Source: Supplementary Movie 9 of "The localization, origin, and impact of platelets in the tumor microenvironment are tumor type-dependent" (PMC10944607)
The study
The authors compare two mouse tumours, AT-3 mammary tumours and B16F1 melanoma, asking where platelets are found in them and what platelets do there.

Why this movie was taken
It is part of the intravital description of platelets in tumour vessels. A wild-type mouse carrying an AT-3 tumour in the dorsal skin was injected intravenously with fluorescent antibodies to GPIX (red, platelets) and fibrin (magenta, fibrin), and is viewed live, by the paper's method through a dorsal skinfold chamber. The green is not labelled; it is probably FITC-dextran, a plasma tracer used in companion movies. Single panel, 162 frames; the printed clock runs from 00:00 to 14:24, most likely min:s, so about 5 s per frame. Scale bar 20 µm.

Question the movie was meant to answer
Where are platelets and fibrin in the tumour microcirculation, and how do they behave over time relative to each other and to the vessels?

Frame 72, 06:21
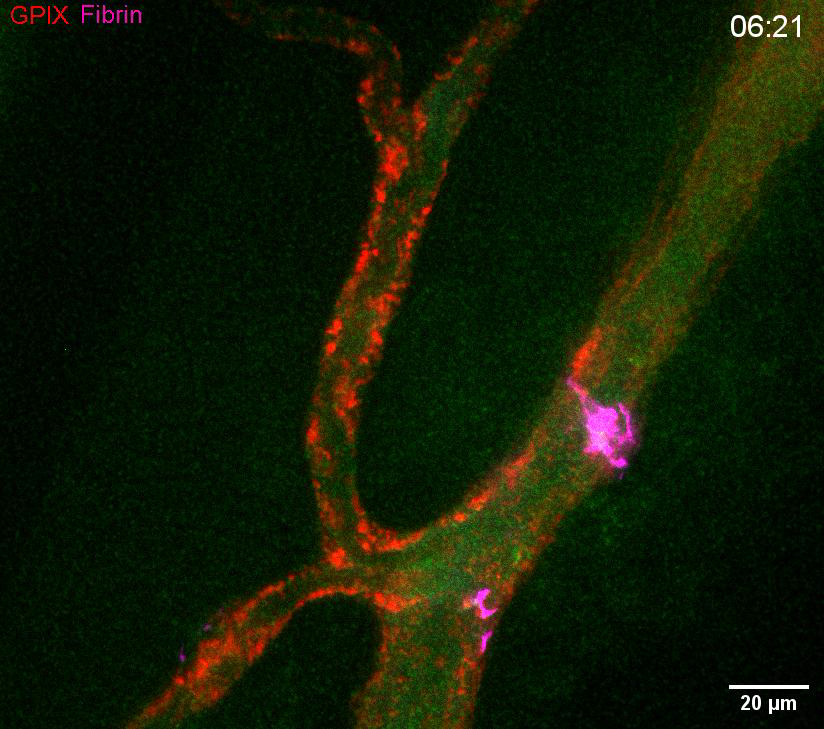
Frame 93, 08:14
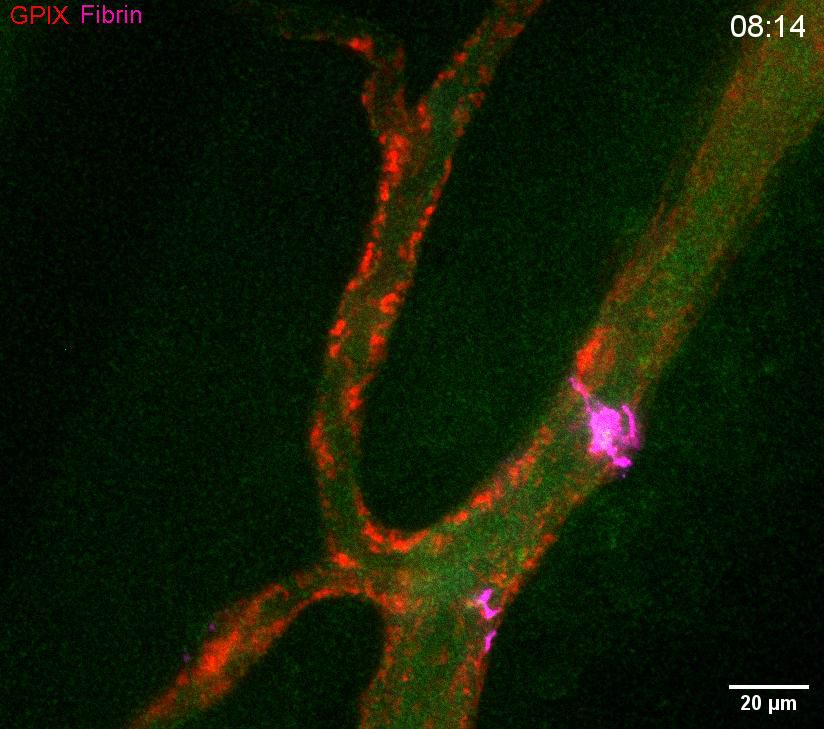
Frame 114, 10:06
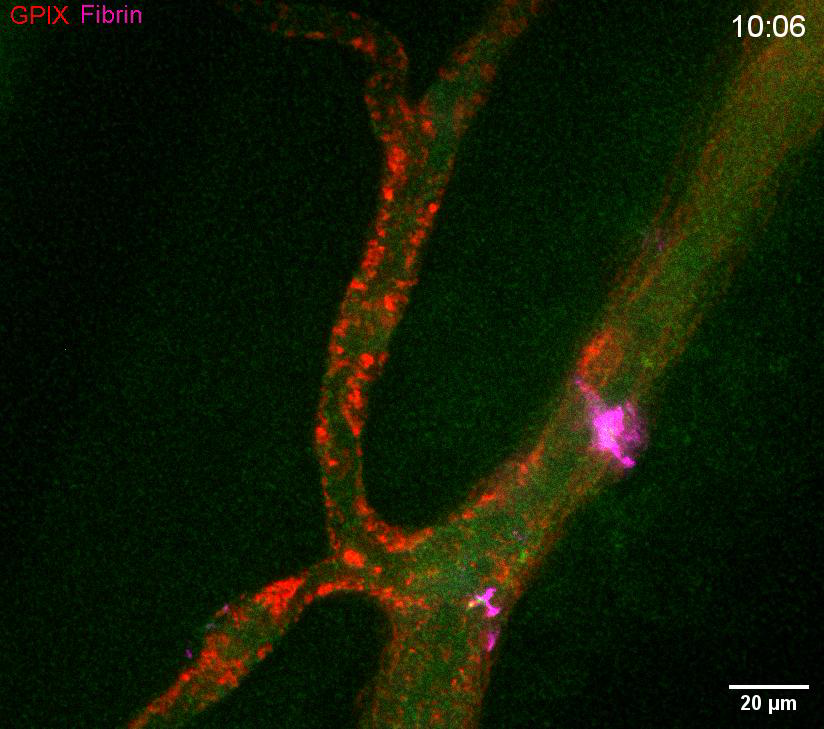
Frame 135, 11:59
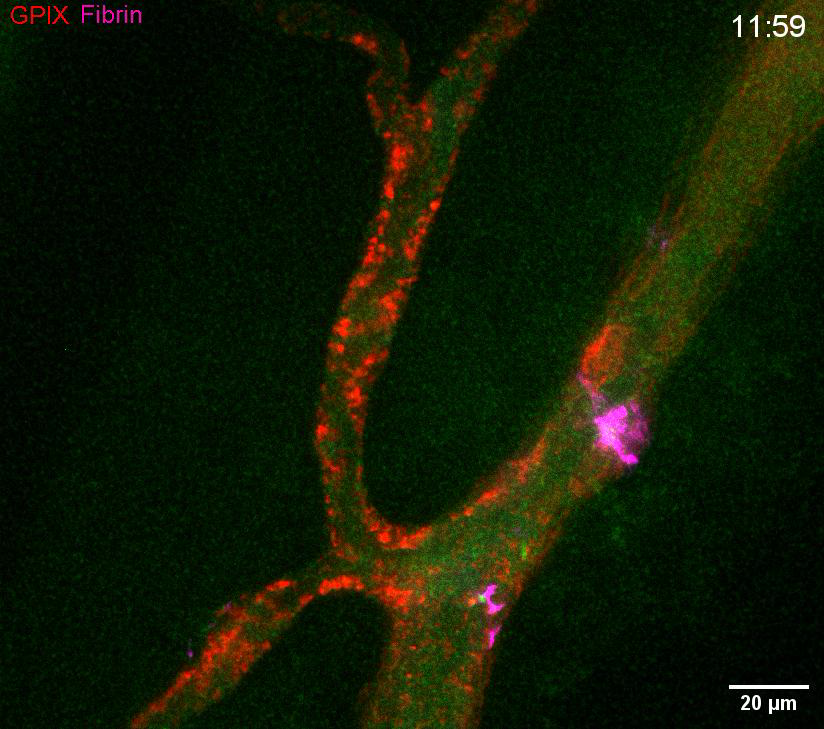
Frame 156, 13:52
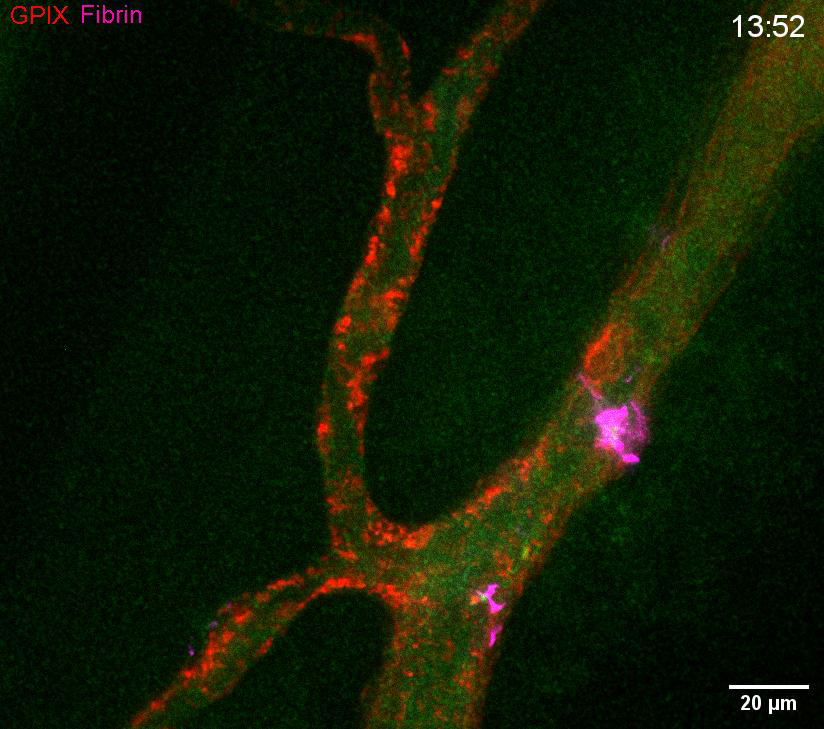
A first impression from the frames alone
A loose platelet aggregate is suddenly shed from one branch while neighbouring vessels keep their coat. Seen: between 09:55 and 10:01 the dense GPIX patch in the branch clears. A wedge about 10 µm long appears in the neck and a hazier mass of about 15 by 9 µm at the mouth. The mass is gone at 10:06 and the wedge by 10:12, with about a third of the branch's GPIX signal. Puncta in the narrower branch and wide vessel stay put, which argues against a field-wide focus change. Inference: an unstable aggregate embolised toward the wide vessel, which would make this branch a feeder into the junction. The two bodies hold more GPIX than the branch visibly lost, so some platelets may have come from another depth or farther along the branch. The background describes location and relative behaviour, not shedding without visible fibrin in the aggregate. The frames do not show what triggered release.

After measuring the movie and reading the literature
Tumour vessel branch sheds a platelet clump
In one branch of one tumour vessel, a pile of platelets that had built up over several minutes just before a narrowing broke loose within about five seconds and apparently moved off toward the larger vessel, while platelets on neighbouring vessel walls stayed in place.

What could not be tested comes first: there is no z-stack and no red-cell flow in this movie, so source depth and flow direction are not measured directly. The result is one clear event in one branch of one movie.

The vessels in this AT-3 field carry a platelet coat that mostly stays put. In one side branch, platelets pile up in a widening before a narrow neck: GPIX in the bulge centre goes from about 49 to 101 over some ten minutes. Some of that is general brightening, since the wide vessel gains about 45%, but the narrow branch is flat after frame 10.

Between frames 112 and 113 (5.3 s) the centre empties, 103 to 67 and then 55 at frame 115. A body of 11.5 x 8.4 µm appears in the neck and stays two frames; another of 15.4 x 8.8 µm appears at the mouth for one. The observation is confirmed, with a correction: the branch loses 20% of its GPIX and the bulge centre 47%, not 'a third'.

Focus or drift does not explain it: neighbours keep intensity and pattern, and plasma tracer rises in the emptied bulge and falls at the neck body. In the same interval 3 of 3 tiles of the branch and branch point shift toward the neck or wide vessel, while 0 of 3 control tiles exceed their noise. This supports release toward the wide vessel.

Several measurements fit less well. The bodies hold about 1.5 times the red that vanished, so platelets from another depth or further up the branch probably contributed. Tracer does not fall at the mouth body. The neck-wall tile does not simply recoil, so part of its shift may be new material. The fibrin channel changes slightly rather than not at all; no fibrin is visible in the bodies, but fibrin-free is not shown. A weaker drop at frame 148 has no visible departing body. Trigger and any leukocyte core are unknown.

No such event was found in 5 other movies, but the detector is unspecific and only two were inspected around their hits. In one AT-3 movie an aggregate stays in place, so shedding is not general.

The paper describes firmly adherent, mainly single platelets and scarce AT-3 microthrombi; Fig. 3 uses a still of this field for a platelet-fibrin deposit. Platelet embolisation is known after laser injury, and increases when fibrin is low. What is left as new is one apparently spontaneous release in a tumour vessel; seven searches found no earlier case.

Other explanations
1. Focus shift (about 3%): a real focus change occurs near frame 96, but at 112-113 neighbours keep position and correlation. A fibrin speck at the bulge wall vanishes at the frame-96 change and reappears at 113 (18 to 47), so a local depth shift of that wall is possible; it would not create bodies 20-50 µm away.
2. Aggregate arriving from the wide vessel or reversed flow (about 10%): would explain the excess red and the mouth body; does not explain the emptying of the bulge or the motion of 3 of 3 branch tiles.
3. Passing embolus from further up the branch that joined or knocked the pile (about 15-20% as a contribution): fits the budget; cannot be separated at 5.3 s.
4. Vessel contraction squeezing out the contents: not excluded; the width measure followed red content and is unusable.
5. Splice, duplicate, scaling or drift (<2%): no duplicates, shift 0.2-0.4 px, changes local.
6. Platelet-coated leukocyte: possible; no leukocyte marker in this movie.

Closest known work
Nearest opened: PMC6899896 (passages). Laser-injured mouse microvessels; counts emboli (>25% of maximum thrombus size) over 3 min, mentions normal shedding in this model, more embolisation when fibrin is low. Same: sudden loss of a large part of a platelet mass with little fibrin. Differs: laser injury and no tumour. Left as new: one apparently spontaneous release in an AT-3 tumour vessel after minutes of build-up.
PMC10944607 (source; passages, Fig. 3, supplement text opened): same movie; stable adherence, scarce AT-3 microthrombi, no shedding.
PMC2853564 (abstract only): P2Y12 stabilises platelet thrombi on ruptured carotid plaques.
PMC12855406 (keyword passages only, no match): bacteria-induced thrombosis in tumour vessels.
7 searches of titles and abstracts found no spontaneous platelet embolisation in a tumour vessel; this is a limited search.

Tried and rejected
- Focus, drift, splice, saturation as the cause: tested, rejected.
- Detector on five other movies: finds the known event first in the main movie (-1.09), but is not specific. MOESM2 scored -3.09 at frame 47, which was false: with green-channel registration the aggregate keeps its signal (101 then 94), with drops only at frames 49 and 61, recovering after 49 (61 is last); these look like focus changes. MOESM4 scored -0.94 from flowing platelets in a 4.9 s clip. MOESM11 (-0.67, frame about 289) showed flowing platelets and a green body near the hit that is gone by frame 300, no shed pile. MOESM3 (-0.54) and MOESM9 (-0.49) hits were not inspected frame by frame.
- Vessel width: unreliable.
- First local-motion run failed (a check error); redone in a check.
- Fibrin speck reappearing at 113: confounded by focus change at 96; not used.
- Earlier statement that the fibrin channel does not rise: corrected to small changes (see best_explanation).

